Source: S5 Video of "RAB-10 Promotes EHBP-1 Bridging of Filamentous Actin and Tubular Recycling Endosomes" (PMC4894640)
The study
The authors examine what the separate domains of EHBP-1 do in basolateral recycling in the worm intestine. The protein has an N-terminal C2-like domain (NT-C2), a central calponin homology (CH) domain and a C-terminal coiled-coil (CC) domain that binds the small GTPase RAB-10.

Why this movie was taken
It is one of five movies comparing wild type, the ehbp-1(tm2523) deletion mutant, and that mutant expressing different two-domain fragments of EHBP-1. This one shows a young adult ehbp-1(tm2523) mutant expressing the C2-CC fragment, which lacks the CH domain. Green is hTAC-GFP, the GFP-tagged alpha-chain of the human IL2 receptor, used as a recycling cargo to label endosomes in intestinal epithelial cells. Single panel, live worm mounted with levamisole, spinning-disk confocal, 1 frame per second. The caption says 3 min, but the file has 240 frames (methods: 180–240 s), so the exact duration is unsure. No scale bar or clock is visible.

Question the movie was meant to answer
What do the hTAC-GFP-labelled structures look like, and how, if at all, do they move over time in this animal?

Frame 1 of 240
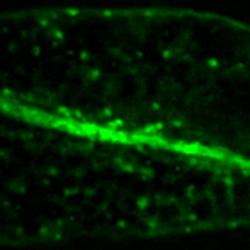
This is the intestinal epithelium of a live worm, a tube of large polarized cells whose apical faces line the lumen and whose basal faces meet the body cavity. hTAC-GFP is a transmembrane cargo that, from other work, enters these cells without clathrin and is returned to the basolateral membrane by recycling endosomes. RAB-10 directs that return, and EHBP-1 is thought to link RAB-10 to membrane and to actin, helping endosomes form tubules. This mutant has only the C2-CC fragment, so EHBP-1 can presumably still bind membrane and RAB-10 but lacks the CH domain, its likely actin link. The movie tests whether that suffices for tubular, motile endosomes.

At the start, the cells hold hTAC in three places: a thin line along the basal edges, a strong strip between the two cell rows, and scattered internal structures. The strip is probably the apposed lateral membranes or the lumen-facing border; one plane cannot decide. Most internal structures are separate rounded puncta, some against the basal membrane, with short chains or stubs beside the strip and faint strands linking a few in one cell row. An extensive tubular network is not evident, which fits impaired tubulation, but one still frame cannot show whether these endosomes move.

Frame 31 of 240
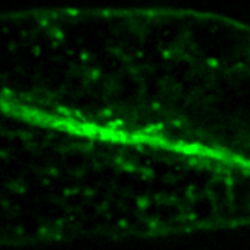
The hTAC-carrying endosomes are almost immobile over these 30 seconds. Nearly every punctum in both cell rows can be matched to itself, in place and with much the same shape, and those at the basal membrane shift only slightly, with no directed runs. The short chains beside the central strip neither lengthen, retract nor detach, and the faint strands in one cell row keep their layout, so they look like stable connections rather than growing tubules.

Levamisole paralyses the body muscles but should not stop traffic inside the intestinal cells, so this stillness probably reflects endosomes that are anchored or lack a pulling force. That fits a C2-CC fragment that holds membrane and RAB-10 but cannot couple them to actin, though without the wild-type movie the defect cannot be assigned to the missing CH domain. Small, dim carriers could still move unseen, and steady brightness does not exclude balanced cargo entry and exit.

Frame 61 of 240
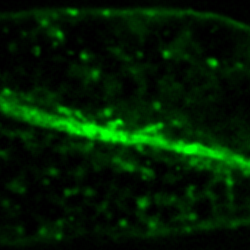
The hTAC-positive endosomes stay in place for a second half-minute, so the stillness now covers about a minute. Puncta in both cell rows and along the basal membrane keep their positions. None makes a directed run, fuses or splits, and the stubs beside the central strip neither extend nor release a carrier. A minute of stillness makes a brief pause between runs less likely and favours tethering or a lack of pulling force, though it cannot tell these apart.

The few differences are subtle. A small cluster just basal to the strip in one row fades gradually and looks less beaded, one patch on the opposite basal membrane dims and flattens, and one beaded stub looks smoother. These endosomes may be losing cargo or slowly changing shape, but slight focus drift or bleaching could do the same, so they are not evidence of recycling or tubule growth.

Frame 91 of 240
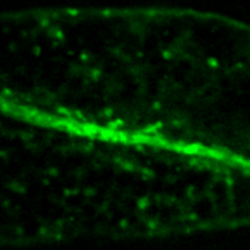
The hTAC-positive endosomes remain parked for a third half-minute, so the same compartments have now held their places for about 90 seconds. Puncta in both cell rows and at the basal membrane still match one to one, and none makes a run, fuses or buds off a carrier. The faint strands also keep their layout.

The longer stub on the central strip neither lengthens nor releases its terminal bead, which is about as distinct from the shaft as it was 30 seconds ago; any change in its outline is too small to read as tubule growth. A few puncta near the basal side of the opposite row look dimmer or more smeared, too weakly to show cargo leaving.

Short tubule-like stubs can therefore persist without the CH domain, yet they show no sign of growth or fission. They could be held by residual links or simply not be pulled.

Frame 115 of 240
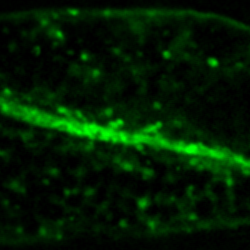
The hTAC-positive endosomes remain held in place, now for nearly two minutes, and the larger puncta stay put throughout this interval rather than leaving and returning. The beaded tip on the stub beside the central strip neither pinches off nor advances, so it looks like a stable part of that compartment, not a carrier about to detach.

The puncta do not drift about their positions either. Endosomes that had only lost their motor or actin pull might still wander, so this points weakly to confinement. Tethers could provide it, but so could crowding: in one cell row, faint hTAC strands skirt rounded unlabelled spaces, probably lipid or yolk granules, which could cage nearby endosomes.

Just basal to the strip in that row, one elongated endosome fades at one end and another looks rounder. Small puncta elsewhere sharpen or dim without moving, so slight focus change explains these differences as well as cargo movement does.

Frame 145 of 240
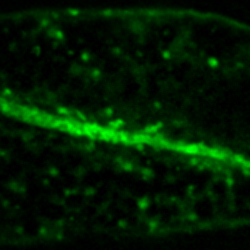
The hTAC-positive endosomes still do not travel, now for almost two and a half minutes. Puncta in both cell rows and along the basal membrane keep their places, and none makes a directed run, fuses or divides. The stub beside the central strip also keeps its length and angle. Its tip bead becomes less distinct but never leaves, which supports the earlier reading that it is part of that compartment rather than a departing carrier.

Signals change in opposite directions without moving. One small punctum just basal to this stub dims and shrinks, while a larger, brighter one nearer the basal membrane holds steady. Deeper in the same row, dim round bodies broader than most puncta are becoming recognisable after brightening slowly since the start. Uniform bleaching cannot explain this mixture. A slow focus shift could, as could cargo leaving some compartments and collecting in others through carriers too small to see.

Stillness this general might also come from stress in the mounted worm. In the wild-type companion movie, however, hTAC tubules remodel throughout, so if that worm was mounted the same way, mounting alone does not stop these endosomes.

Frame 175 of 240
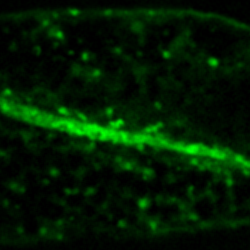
The hTAC-positive endosomes still show no transport, now for nearly three minutes. Puncta in both cell rows and at the basal membrane keep their places, and none makes a run, fuses or splits.

The longer stub beside the central strip and its shorter neighbour keep their length, angle and attachment. The longer stub's terminal bead stays merged into the shaft, with no progress toward fission.

Two small puncta basal to the longer stub stay in place but keep dimming, to about a third and a half of their starting brightness, while the whole field has faded by only about a tenth. Meanwhile one punctum and the dim round bodies deeper in the same row grow brighter in place. Gains and losses side by side, without movement, fit a slowly shifting focal plane better than a general loss of cargo, though real emptying of single endosomes is not excluded.

Stubs that last this long look more like fixed extensions of a compartment than carriers in transit. Recycling could still continue through carriers too faint or brief to resolve, so this stillness shows little visible endosome movement, not a measured block in cargo return.

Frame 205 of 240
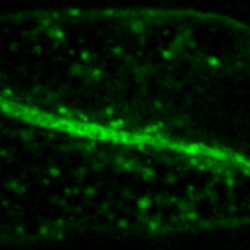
The hTAC-positive endosomes remain parked, now for over three minutes. Puncta throughout both cell rows keep their places, and none makes a directed run, fuses or splits. The longer stub beside the central strip keeps its full length and its tip stays attached, no longer a clearly separate bead, and the shorter stub keeps its position. This again supports fixed extensions over carriers in the act of leaving.

The differences are in brightness. A small isolated punctum basal to the longer stub dims further in place, and one spot on the nearby basal membrane blends further into the membrane line. Fusion of that spot with the plasma membrane could spread its cargo this way, but no sudden loss is seen. The dim round bodies deeper in the row continue to brighten, so slight defocus of some structures and better focus of others is at least as likely.

C2-CC therefore coexists with hTAC-bearing endosomes that show almost no visible movement. In the companion movies, small hTAC structures do move in worms expressing C2-CH but hardly in those expressing CH-CC, so both the C2-like and the CH domain may be needed for movement. One worm per condition makes that a suggestion only.

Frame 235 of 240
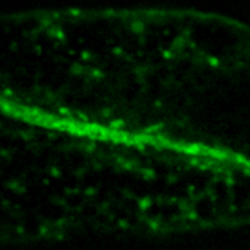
The hTAC-positive endosomes remain almost entirely parked as the recording nears four minutes, with one small exception. A round punctum just basal to the central strip, beside the shorter stub, loses nearly half its brightness in two steps over this half-minute, the second in the last few seconds, and ends displaced by about its own radius. The neighbouring stub and puncta hold their places and most of their brightness. A local shift like this is hard to blame on bleaching or on the whole gut moving. The endosome is probably drifting out of the optical section, though some cargo loss is possible; it makes no directed run and does not visibly fuse with the strip.

The longer stub looks like a plain thin rod, without lengthening or detaching. This is only the latest stage of a slow change, since its terminal bead had already blended into the shaft well before this interval. Cargo or membrane may have redistributed along an anchored tubule, but slow defocus of the tip would look the same. Endosomes with C2-CC can thus wobble locally, yet show no sustained transport.

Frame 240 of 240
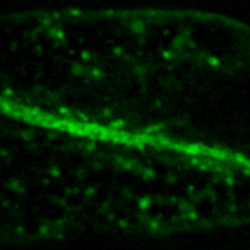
The hTAC-positive endosomes do not travel in these last five seconds. Puncta in both cell rows and along the basal membrane stay in place from second to second, and none makes a run, fuses or buds off a carrier. The punctum that had just shifted beside the shorter stub goes no farther and regains a little brightness, so it has not emptied into the strip.

The longer stub on the central strip keeps its length and attachment. Its outline looks smooth in one second and slightly lobed in the next, which at this faint level is probably signal noise rather than membrane remodelling.

Over the whole recording, C2-CC is accompanied by mostly punctate endosomes and a few short stubs, with almost no visible transport, whereas the wild-type companion movie shows a branched hTAC network that keeps remodelling. EHBP-1 lacking the CH domain can probably still bind membrane and RAB-10 without mobilising these compartments through actin. Actin itself is not labelled, so that step remains an inference, and recycling by very small or faint carriers is not excluded.

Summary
Intestinal cells internalize hTAC and, from other work, return it to the basolateral membrane through RAB-10-dependent tubular recycling endosomes. EHBP-1 connects RAB-10 to these membranes, and its CH domain binds F-actin and assists tubulation (PMC7239482); this mutant has only C2-CC, without the CH domain. At 0 s, hTAC marks the basal membranes, a strong central strip of uncertain membrane identity, many separate puncta, a few short stubs and faint strands in one cell row. Most puncta keep their positions to 239 s within a small fraction of their own width, with no directed run, fusion or fission seen. The two main stubs keep their length and attachment. The one clear exception is a punctum beside the shorter stub, which shifts by about its own radius and dims after 204 s while its neighbours stay put.

Other changes are slow, local and in place. By 144 s one small punctum near the longer stub has lost more than half its brightness, and basal-membrane spots in the same row have dimmed, while the whole field fades by only about 8% (13% by the end). Meanwhile, a punctum and some larger, dim round bodies deeper in that row become steadily clearer. Slow focus drift probably explains much of this, though not obviously the one local displacement.

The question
The hTAC-labelled structures are mostly rounded puncta, with a few short stubs and sparse strands rather than an extensive tubular network. They are almost immobile. Even a small carrier with about a quarter of a typical punctum's brightness should have been noticeable had it run through the cytoplasm, and virtually none was; fainter carriers could be missed. The companion movies put this in context. Wild type has a branched network that remodels strongly: about 64% of its fine pattern changes over two minutes, against about 16% here. The uncomplemented mutant (about 21%) and CH-CC (about 16%) are similarly still, and C2-CH is intermediate (about 36%), with small structures that move. So C2-CC does not visibly restore motility or a network, and comparison with C2-CH and CH-CC suggests that the C2-like and CH domains may both be needed. There is one worm per condition, focal planes differ, and actin is unlabelled, so this does not show why movement is absent.

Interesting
1. Dim round bodies in the stub-bearing row, larger than most puncta, brighten gradually from the first minute and level off after about 210 s. They could be organelles coming into focus, hTAC entering late endosomes or lysosomes, or autofluorescent gut granules. The known blue-light flash of gut granules rises sharply, spreads and dissipates (PMC12610399), unlike this slow rise. Confidence is high that they appear, low on the cause. Z-stacks with a lysosome marker such as LMP-1, and worms without GFP, would separate these.

2. Stubs last about four minutes without growing or breaking. The longer one begins with a distinct terminal bead that blends into the shaft over the first two minutes and does not clearly return. It could be a stable tubule whose extension and fission are stalled. Persistence is quite certain; redistribution of membrane or cargo is a guess, since defocus also smooths a tip. Faster 3D imaging with RAB-10 and actin markers, plus photobleaching of a stub, would test continuity and cargo exchange.

3. Puncta barely wander, which suggests tethering or crowding rather than only lost pulling force. Confidence is low to moderate: wild-type endosomes remodel in the companion movie, which makes mounting alone an unlikely cause, but stress in this animal remains possible. Particle tracking after separate disruption of actin and microtubules would test this, since RAB-10 and the exocyst also work with microtubules to form these tubules (PMC8219167).

